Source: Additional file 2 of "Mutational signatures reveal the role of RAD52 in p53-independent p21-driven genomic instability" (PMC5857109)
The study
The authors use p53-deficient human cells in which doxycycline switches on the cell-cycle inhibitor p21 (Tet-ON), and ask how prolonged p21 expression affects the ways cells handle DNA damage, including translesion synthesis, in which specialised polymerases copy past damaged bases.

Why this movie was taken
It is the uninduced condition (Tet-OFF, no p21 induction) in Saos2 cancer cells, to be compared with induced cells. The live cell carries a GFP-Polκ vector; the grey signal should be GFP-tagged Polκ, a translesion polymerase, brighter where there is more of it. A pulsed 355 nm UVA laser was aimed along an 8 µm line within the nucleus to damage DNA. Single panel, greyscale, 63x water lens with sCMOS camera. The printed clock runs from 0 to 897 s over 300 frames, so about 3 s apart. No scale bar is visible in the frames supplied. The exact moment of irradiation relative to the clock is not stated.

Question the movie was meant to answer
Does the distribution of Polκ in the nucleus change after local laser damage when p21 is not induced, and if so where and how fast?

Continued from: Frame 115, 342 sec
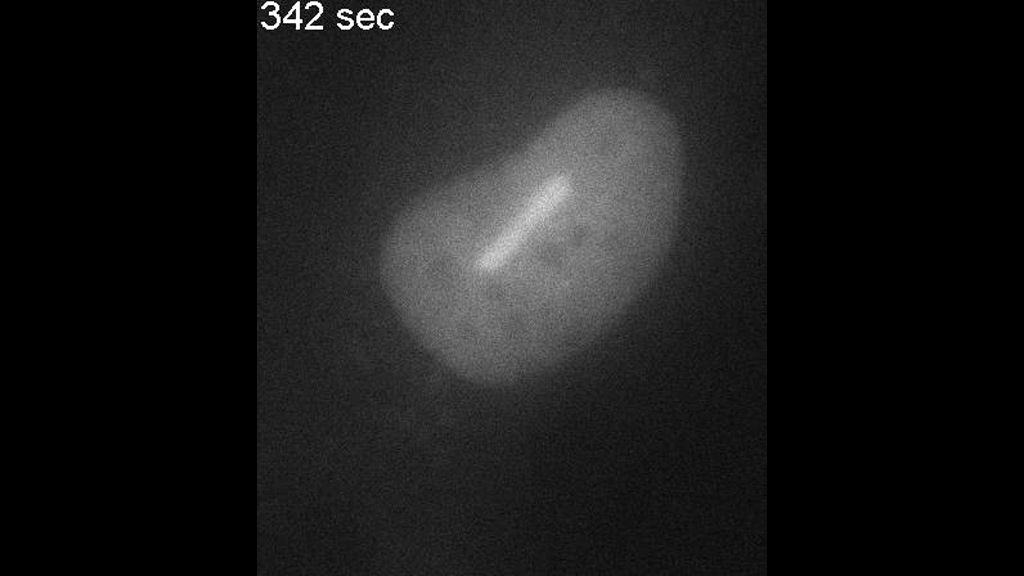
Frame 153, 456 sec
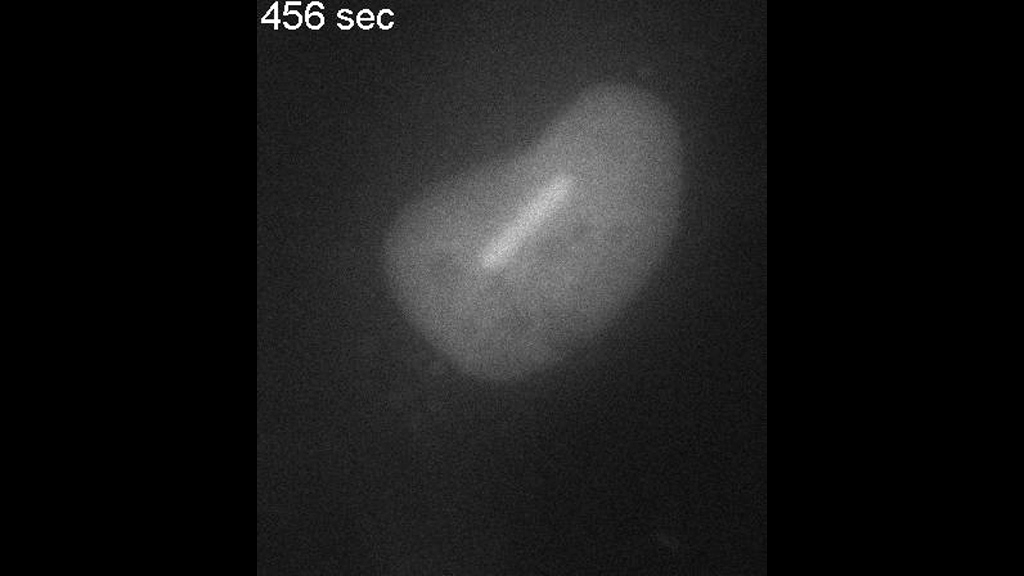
Polκ remains concentrated at the damaged DNA more than seven minutes after the pulse, and binding is now close to balanced with release. Over these 114 s the Polκ stripe dims slightly and remains well above the free pool, while the track's share of the nuclear Polκ signal changes by only about 2%. Such a small loss could come from slight defocus or slow release as repair removes binding sites. It does not show that repair is complete.

The damaged track has stopped contracting: the stripe's length changes by no more than can be measured. It is back near its length at 30 s, so recompaction of the relaxed chromatin has probably run its course.

The nucleus keeps reshaping. Its indentation gradually deepens again, reversing the earlier shallowing, while both poles and the stripe's lower end shift slightly toward the upper pole. Shifting cytoskeletal forces probably flex the nucleus and carry its chromatin, with Polκ still attached. Since the indentation can deepen without the stripe dimming abruptly, nuclear reshaping alone is a poor explanation for the 228 s step.

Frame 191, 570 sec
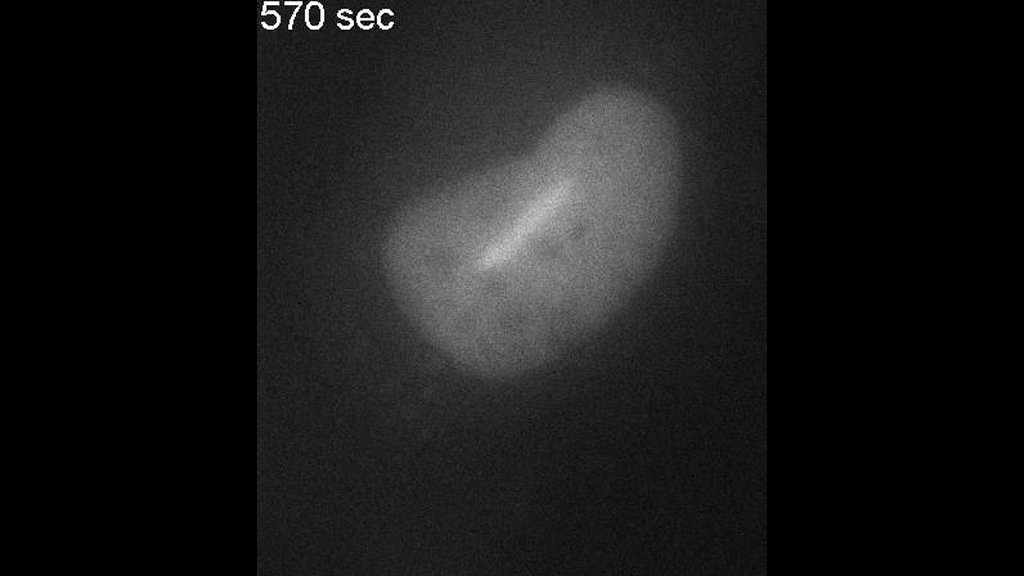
Polκ is still held at the damaged chromatin more than nine minutes after the pulse, with little sign of net release. The Polκ stripe stands out gradually less from the free pool than at 456 s, by about 6%, and its upper end looks fainter. Yet the track's share of the nuclear Polκ signal falls by only about 1%. The same bound population therefore seems spread slightly more widely in the image, as a gradual change in focus or tilt would do. Repair removing binding sites, especially where damage was lighter, could contribute only a little.

The track is no longer contracting: the stripe keeps its length while turning by a degree or two. Any recompaction has therefore ended or is too small to see beneath nuclear movement. The indentation stays deep and the upper pole draws slightly inward, so continued flexing of the nucleus probably turns the chromatin and its bound Polκ together.

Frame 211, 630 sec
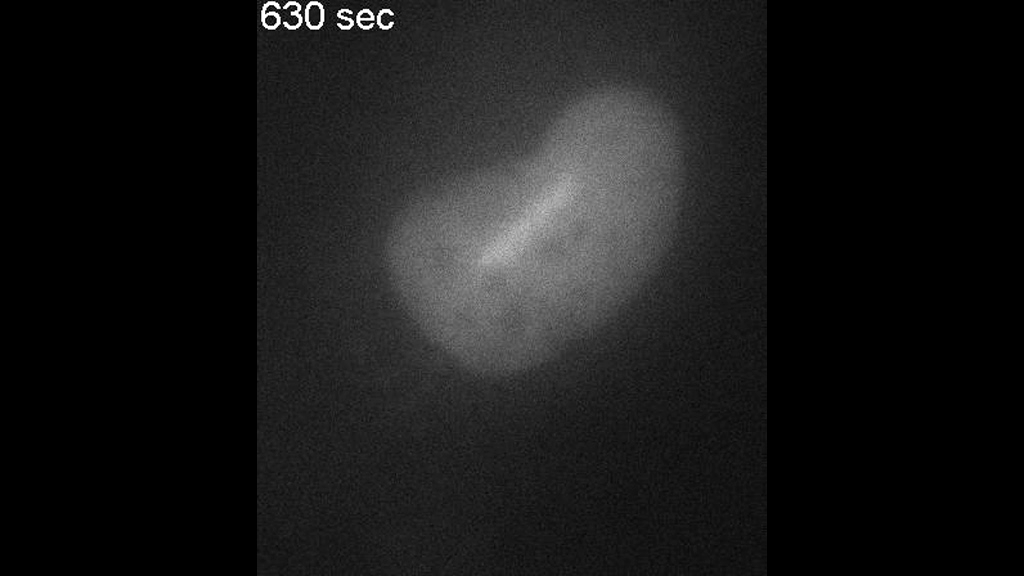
Polκ is still held at the damaged chromatin more than ten minutes after the pulse, though it is steadily less sharply seen. Over this minute the Polκ stripe loses contrast with the free pool gradually, by about a tenth, and then more abruptly in the last few seconds, when the nuclear margin also softens and spreads. The total Polκ on the track, taken as a share of the nuclear signal, falls by only 1–2% before that last step, while the stripe becomes slightly broader. Spreading without loss points to defocus or tilt rather than to unbinding. Slow loss through repair remains possible but is too small to separate from these effects.

The stripe appears up to 5% longer, which the same blur or tilt could produce, so it gives no sign of renewed chromatin contraction and only weak evidence of loosening. The nucleus continues to flex slightly around its indentation, probably under cytoskeletal forces, and the stripe's upper end moves a little toward the upper pole. Bound Polκ seems simply to travel with the chromatin while binding and release stay close to balanced.

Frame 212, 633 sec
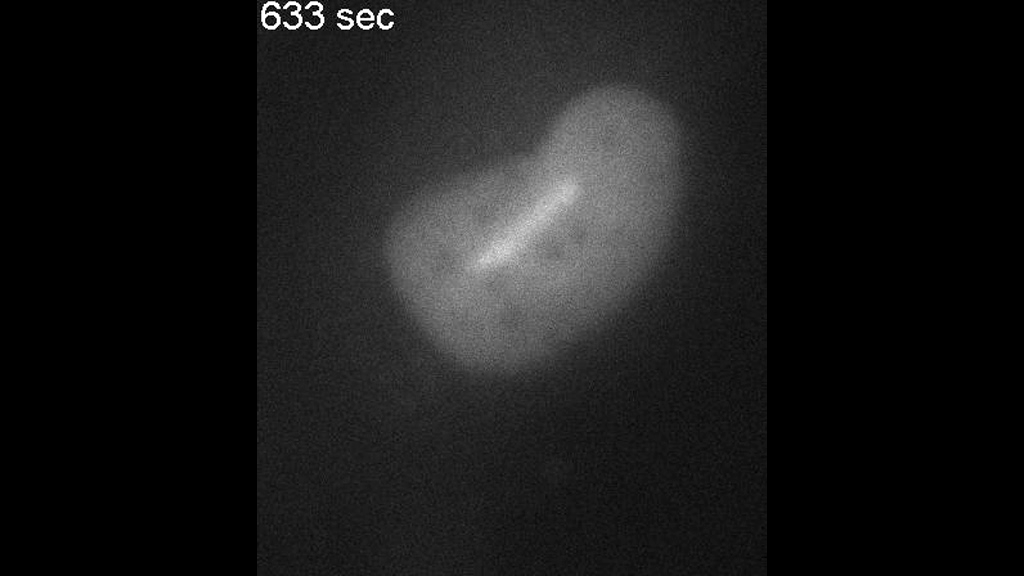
Polκ has probably not been recruited in a new burst; the same bound population has most likely come back into focus. Within 3 s the Polκ stripe gains about a quarter in contrast along its whole length, while the nuclear margin tightens and the indentation of the nucleus and the Polκ-poor compartments beside the stripe sharpen. New binding would not redraw the nuclear margin, and the free pool becomes brighter rather than showing a matching loss. This supports defocus as the cause of the fading just before 630 s, and shows that Polκ is still strongly retained more than ten minutes after the pulse.

The stripe appears only a few percent longer and turned by about a degree, so the damaged track is at most slightly tilted, though a rapid nuclear movement could contribute. A focal change of this size alters the apparent length far less than the damaged track has shortened since its peak near 100 s. Focus alone therefore does not explain that shortening away.

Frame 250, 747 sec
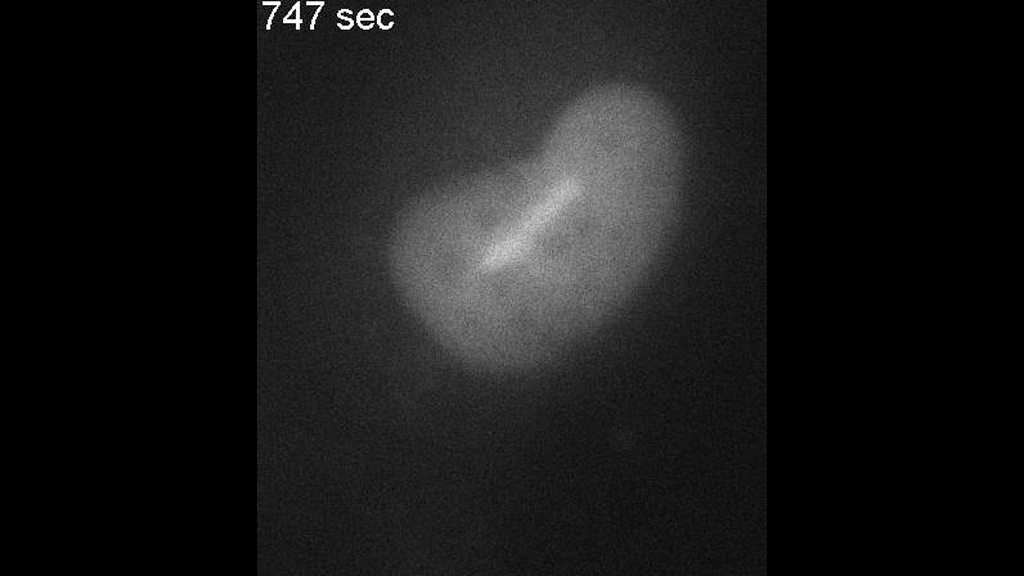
Polκ remains bound along the damaged chromatin about twelve minutes after the pulse, with repair or release still far from clearing it. Over these 114 s the Polκ stripe dims only slightly and stays well above the free pool, and its share of the nuclear Polκ signal falls by about 4%. Mild defocus or slow loss of binding sites could each explain that.

Bound Polκ becomes less evenly distributed: the stripe's lower half gradually looks broader and more diffuse, while its upper end becomes narrower. Chromatin loosening or late binding at the lower end, with release at the upper end, could produce this. The nuclear margin stays as sharp as before, so general blur is a poor explanation, but a tilt of the track alone could still look the same.

The nucleus's lower-left margin draws inward while the upper pole barely moves. The lower end of the stripe shifts slightly the same way, with the stripe shortening by no more than a few percent, so nuclear flexing probably carries this part of the chromatin without clear further compaction.

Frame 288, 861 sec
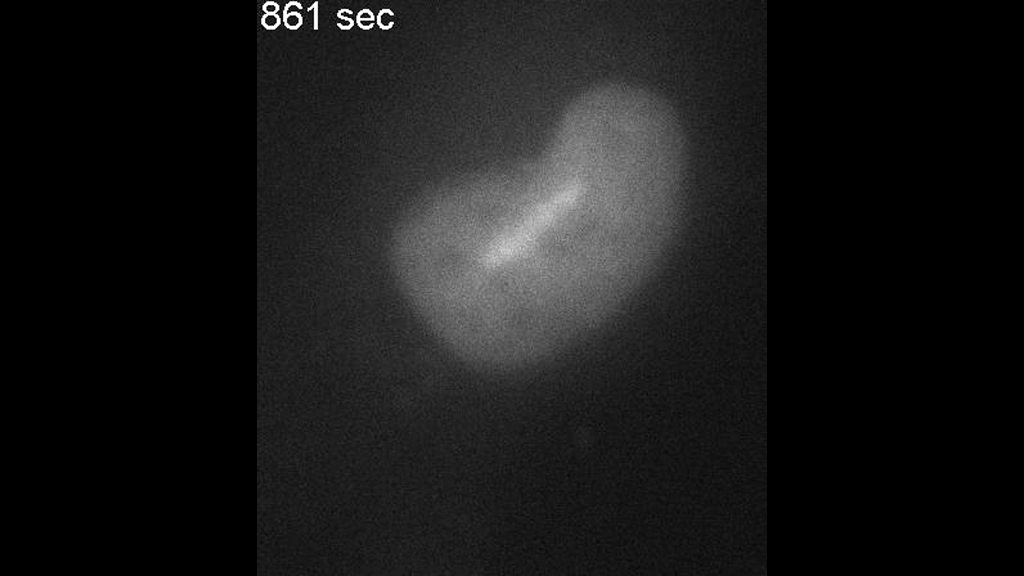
Polκ is still held on the damaged chromatin about fourteen minutes after the pulse. Over these 114 s its stripe fades slightly, in step with the free pool, and remains the brightest structure in the nucleus; the track's share of the nuclear Polκ signal does not change. Imaging bleach of bound and free molecules in near balance explains this better than slow release. Without induced p21, Polκ retention therefore outlasts its rapid recruitment by many minutes, though this movie alone cannot show that p21 would change that.

Bound Polκ stays broader in the lower half of the track and narrower in the upper half through most of the interval. Such persistence makes a real difference in chromatin spread or binding sites somewhat more plausible than at 747 s, but a stable tilt would look similar.

The nucleus continues to bend slightly: its upper lobe shifts sideways while the indentation stays sharp. The stripe turns by about three degrees without changing length, so nuclear flexing is a sufficient explanation and there is no sign of renewed compaction.

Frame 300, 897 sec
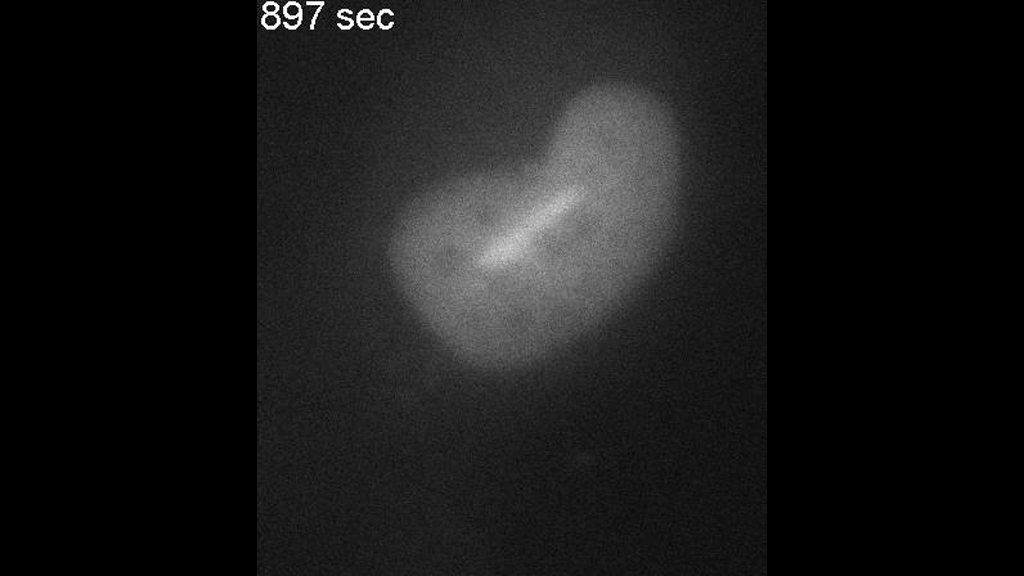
Polκ is still held at the damaged chromatin when the movie ends, nearly fifteen minutes after the pulse, with no clear recruitment or release over these 36 s. The Polκ stripe stays well above the free pool, broader in its lower half and tapering toward its upper end. Nearby Polκ-poor compartments become more distinct without the stripe losing that shape, so blur alone explains it less well. Tilt, uneven binding and local chromatin spreading remain possible.

The nucleus bends further: its upper lobe narrows as the outer side draws inward. The stripe's upper end draws inward with it while the lower end stays put, shortening the stripe by about 5% within some 20 s. Flexing or tilt of that lobe probably carries this end of the track, since the total Polκ held does not fall.

Without induced p21, Polκ therefore concentrates at the damage within about 3 s, nears a plateau in about a minute and persists to the end. Whether individual molecules stay bound or keep exchanging is unresolved.

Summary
Polκ begins as a mostly mobile nuclear pool, from which DNA damage creates a local trap. At 0–15 s it fills the nucleus without a stripe. By 18 s a broad dim trough suggests that the UVA pulse has bleached GFP. Mobile Polκ refills most of the trough by 21 s, while a narrow line rises above its surroundings, showing retention at the irradiated DNA. About half of the eventual gain is present by 27 s and nine tenths by 45–51 s; the amount held peaks at about 80 s, and its share of the nuclear signal levels off by about two minutes.

The track itself changes too. It lengthens by about a third up to 100 s, then returns to near its starting length by about 340 s, while the nucleus stretches by only about 5% and recovers. The Polκ held, as a share of the nuclear signal, drifts down by about a fifth between two and six minutes, apart from a focus step at 228 s, and then stays nearly level to 897 s. Later changes in contrast, including those at 630 and 633 s, are mostly focus or tilt. Meanwhile the nucleus flexes and its indentation deepens, carrying the damaged chromatin and its bound Polκ along.

PCNA is a known Polκ partner and low p21 should leave it available, but neither protein is visible here.

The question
Yes: without p21 induction, Polκ redistributes from a diffuse nuclear pool to a narrow line on the damaged chromatin. The movie answers where and how fast clearly for this one cell. The 15 s frame shows no line, 18 s shows the probable bleach, 21 s the first line, and 30 and 51 s strong accumulation. Recruitment is therefore detectable about 3 s after the inferred pulse, near the sampling limit, and retention lasts nearly 15 minutes.

The movie only partly answers how long binding stays at full strength, because bleaching and focus changes affect brightness. The effect of p21 requires comparing many cells: in the companion movie of one induced Saos2 cell, a Polκ line also appears within about 3 s of the bleach, so induction does not abolish early recruitment there. GFP alone cannot identify the lesion or binding partner.

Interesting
1. Polκ capture within about 3 s, nearly complete in 30–60 s, is faster than PCNA loading at UVA tracks in other cells, which peaks at 4–6 min, and closer to PARP1, which peaks within about a minute (PMC6284507). PARP-dependent scaffolds may therefore start recruitment, with PCNA helping to retain Polκ later. The speed is well supported; the mechanism is a guess. PCNA-binding or ubiquitin-binding Polκ mutants, PARP inhibition and a PCNA co-marker could separate the routes.

2. Polκ's share at the track falls between about two and six minutes while the free pool hardly fades, which could mean that repair or recompaction is removing some binding sites before a stable remainder is left. Confidence is moderate at best, because focus changes interfere. Bleach-corrected z-stacks could measure net loss; FRAP on the stripe would show whether individual molecules exchange or stay bound.

3. The damaged track lengthens and then shortens on the time course of chromatin relaxation and slow recondensation described at laser tracks in other cells (PMC12276361). Polκ-poor compartments beyond its ends separate by only about half the distance it gains, so uniform nuclear stretching does not explain it, though deformation, tilt and changing Polκ binding at the tips contribute uncertainty. After 100 s the track also turns by more than ten degrees as the nucleus bends. Three-dimensional imaging of labelled histones, unirradiated controls, and PARP or actomyosin inhibitors could distinguish these.

